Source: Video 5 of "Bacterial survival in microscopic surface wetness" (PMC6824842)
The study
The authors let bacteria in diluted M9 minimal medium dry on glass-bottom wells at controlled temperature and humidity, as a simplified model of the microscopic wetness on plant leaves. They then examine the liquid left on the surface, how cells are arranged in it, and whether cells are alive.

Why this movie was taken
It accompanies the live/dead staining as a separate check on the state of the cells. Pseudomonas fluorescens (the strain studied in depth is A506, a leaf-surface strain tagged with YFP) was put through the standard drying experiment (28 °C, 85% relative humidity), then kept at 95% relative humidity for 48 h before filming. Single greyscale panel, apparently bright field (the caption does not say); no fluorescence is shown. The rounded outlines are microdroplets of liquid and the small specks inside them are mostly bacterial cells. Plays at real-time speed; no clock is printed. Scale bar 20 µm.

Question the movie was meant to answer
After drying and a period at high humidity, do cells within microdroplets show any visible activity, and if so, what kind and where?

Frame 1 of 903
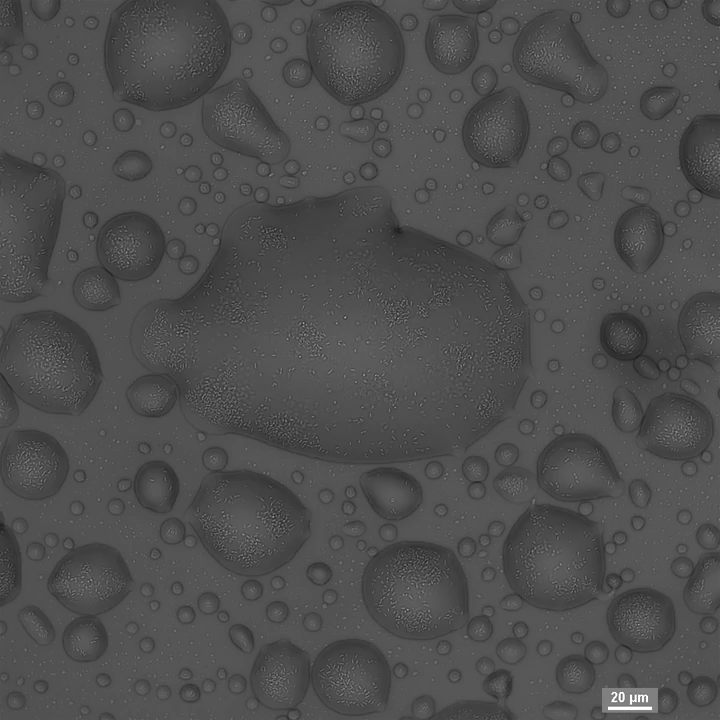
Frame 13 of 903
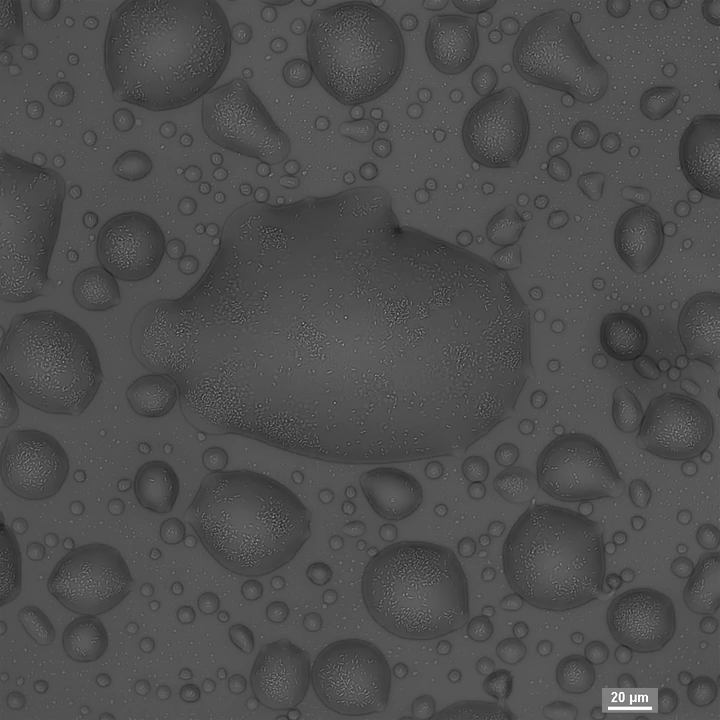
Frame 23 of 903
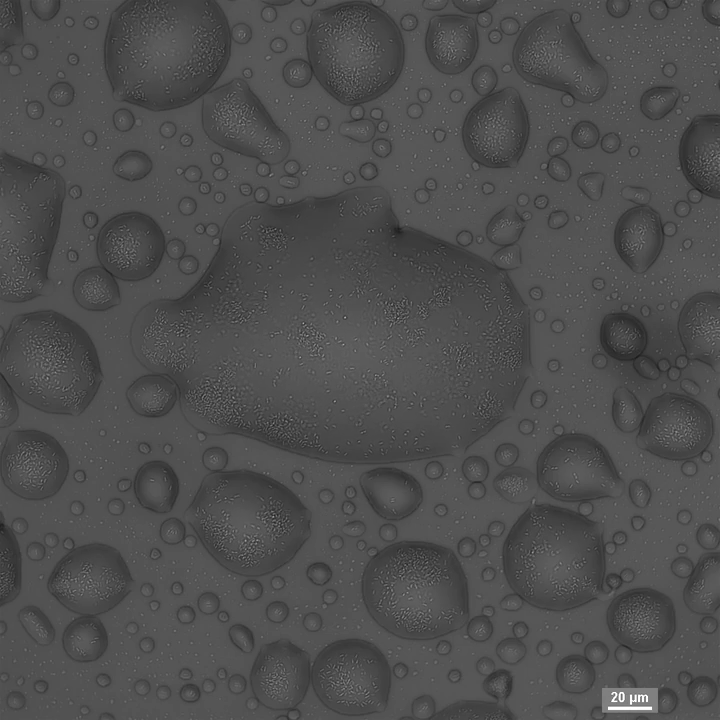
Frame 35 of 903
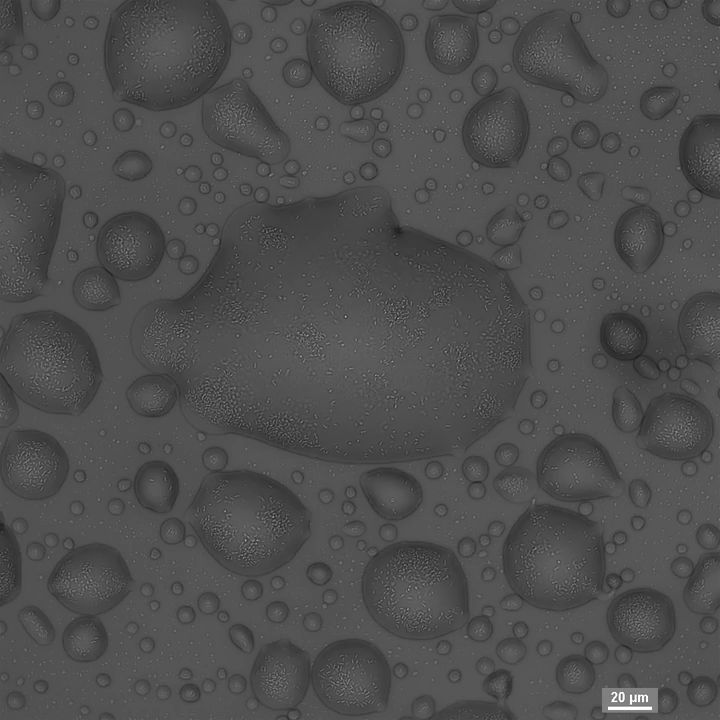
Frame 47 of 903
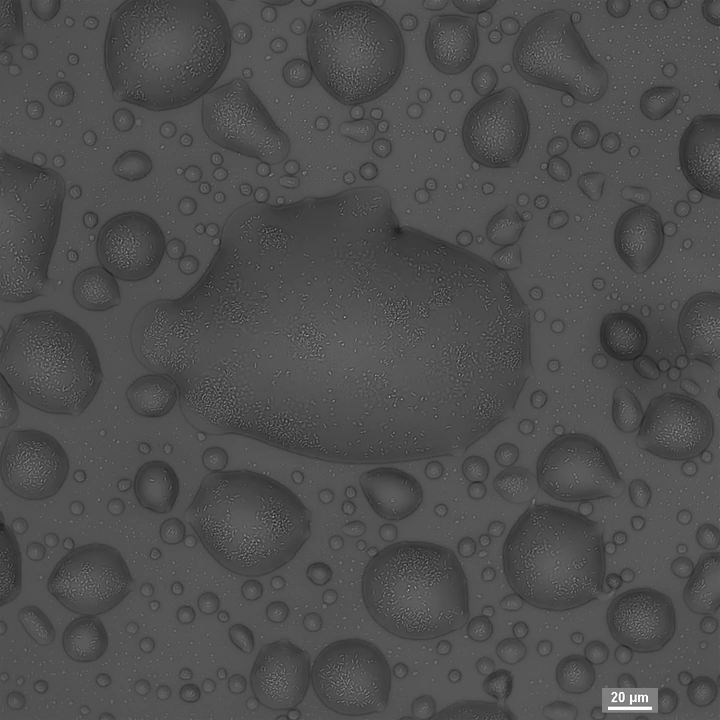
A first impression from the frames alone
Similar-sized neighbouring droplets differ sharply in the mobile share of their cells. In the two still droplets almost every rod keeps its position all movie, while a droplet of similar size holds a sustained swimmer and another has most rods moving. All shared the same drying and humidity history, so something local probably sets the state: final salt load, liquid depth, attachment, or a collective property of the founding cells. If whole droplets live or stop together, survival would be decided droplet by droplet rather than cell by cell.

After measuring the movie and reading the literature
Similar-sized droplets hold different shares of moving bacteria
After drying and two days in humid air, 3 of 10 similar-sized droplets hold almost only motionless bacteria while others hold many moving ones, but this spread is what one expects if moving and motionless cells merely sit in small local clusters, so there is no need for whole droplets to live or stop together.

Two tests bound this claim. Viability, salt and depth could not be tested: the movie has no stain or height and only one usable field. And the test of a droplet-level state in size-matched droplets came out against needing one.

After drying and 48 h at high humidity, Pseudomonas fluorescens cells sit in many separate droplets. The first reader noticed that some crowded droplets look frozen while similar ones teem with motion. That is correct. I scored each bright cell by whether its image patch persisted; displaced patches scored 99% mobile and background specks 1-2%. Among 10 droplets of 27-33 um with at least 25 scored cells, 3 had 0-1 mobile cells of 34-35 and 5 had 17-43% mobile, the top being 13 of 30. At about 43 um the range was 7-57%. A later start, other thresholds and a pixel-based measure broadly agree, although d11 rises to 11% at the loosest threshold. The still droplets contain a few wiggling cells and one brief transit.

The reader suggested that something local to the droplet sets the state, and that whole droplets may live or stop together. Independent cells are indeed rejected (dispersion 5.3-8.4). But mobile cells also clump inside the single large connected droplet, whose 35-cell patches vary as much as droplets do (SD 0.181 against 0.182). A model with only that clumping, applied to real cell positions, reproduces the size-matched spread (p=0.39-0.59) and the number of nearly still droplets (3 seen, 1.9-2.7 expected). Across all sizes some excess remains in some comparisons (p=0.02-0.12), which the known size trend could supply. Same-droplet pairs also resemble each other at 20-45 um more than pairs in different droplets, so a weak droplet effect is not excluded.

In droplet d18 swimming continues while 0 of 14 other scored cells move, so that liquid permits swimming and the fixed cells differ as cells. Whether they are dead, dormant or stuck is untested, as is the origin of the clumps; founding aggregates are a natural guess.

The source paper mentions swimming only qualitatively in the passages read. Its figures already plot wide scatter of live fraction per droplet and per aggregate, with a size model of r-square 0.39. Searches found no per-droplet motility comparison of drying survivors. What is added is a motion-based count and the finding that local clumping suffices, in one field. Live/dead stain with motion and droplet height in many fields would decide the rest.

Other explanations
1. Independent cells: rejected, <0.01. Dispersion 5.3-8.4.
2. Droplet size alone: 0.05. For: positive area coefficient 0.44-0.60. Against: rho 0.28, p=0.14; 0/34 to 13/30 within 27-33 um.
3. Droplet-level state (salt, collective switch) beyond size and clumping: 0.12. For: some all-size comparisons, p=0.02-0.03; residual dispersion 4.1-6.3 after area, local density, brightness and rim distance, although that model ignores clumping. Against: the size-matched test needs no such effect, and d18 and d9 mix swimmers with fixed cells.
4. Attachment rather than death as the reason cells are fixed: 0.3, compatible with the main account. Cells in the still droplets jitter 0.06-0.07 px, against 0.26-0.29 px in d21 and d1, so they look fixed rather than loose. Untested without stain.
5. Depth or focus: not measured; 0.05. Brightness is alike, amplitude 8-9, rho -0.34, p=0.08; the pixel-based measure agrees.
6. Compression, duplicate frames or drift: <0.03. Near-duplicate frames and keyframe jumps exist but are field-wide; specks stay 1-2% mobile.

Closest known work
Nearest: PMC6824842 (opened, source). Same: per-droplet and per-aggregate live fractions scatter widely at a given size, with mixed clusters inside a droplet. Left as new: motion rather than stain, counts in size-matched recovered droplets, and a test showing that local clumping suffices.
PMC9723546 (opened, keyword passages): droplet size controls plasmid transfer per cell; the passages returned contain nothing on motility.
PMC8076497 (opened, keyword passages): review proposing microscale heterogeneity, segregation into droplets and motility as topics; no per-droplet motility data there.
PMC6824863 (opened, keyword passages): commentary repeating the droplet-size trend.
PMC12541401 (abstract only, not opened): motile E. coli confined in droplets, dependent on size and concentration; not drying survivors.
PMC3790818 (abstract only, not opened): leaf model with water drops of different volumes; cluster growth, not mobility.

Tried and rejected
Droplet-level effect in size-matched droplets: not needed. My earlier reading that such an effect "probably exists" is withdrawn. Size, cell number, brightness and density singly: none reached p<0.05. The naive chi2 p-values (about 1e-21) are not evidence for a droplet switch, because tiles in one droplet are also overdispersed. The different-droplet correlation of +0.13 to +0.19 at 15-20 um goes against a droplet boundary effect but rests on about 150 pairs from few droplets. Correlation decay within the large droplet is partly forced by centring on its own mean. The track count missed d14's edge transit and the wiggling cells in d24 and d11, so zero tracks is not zero motion.

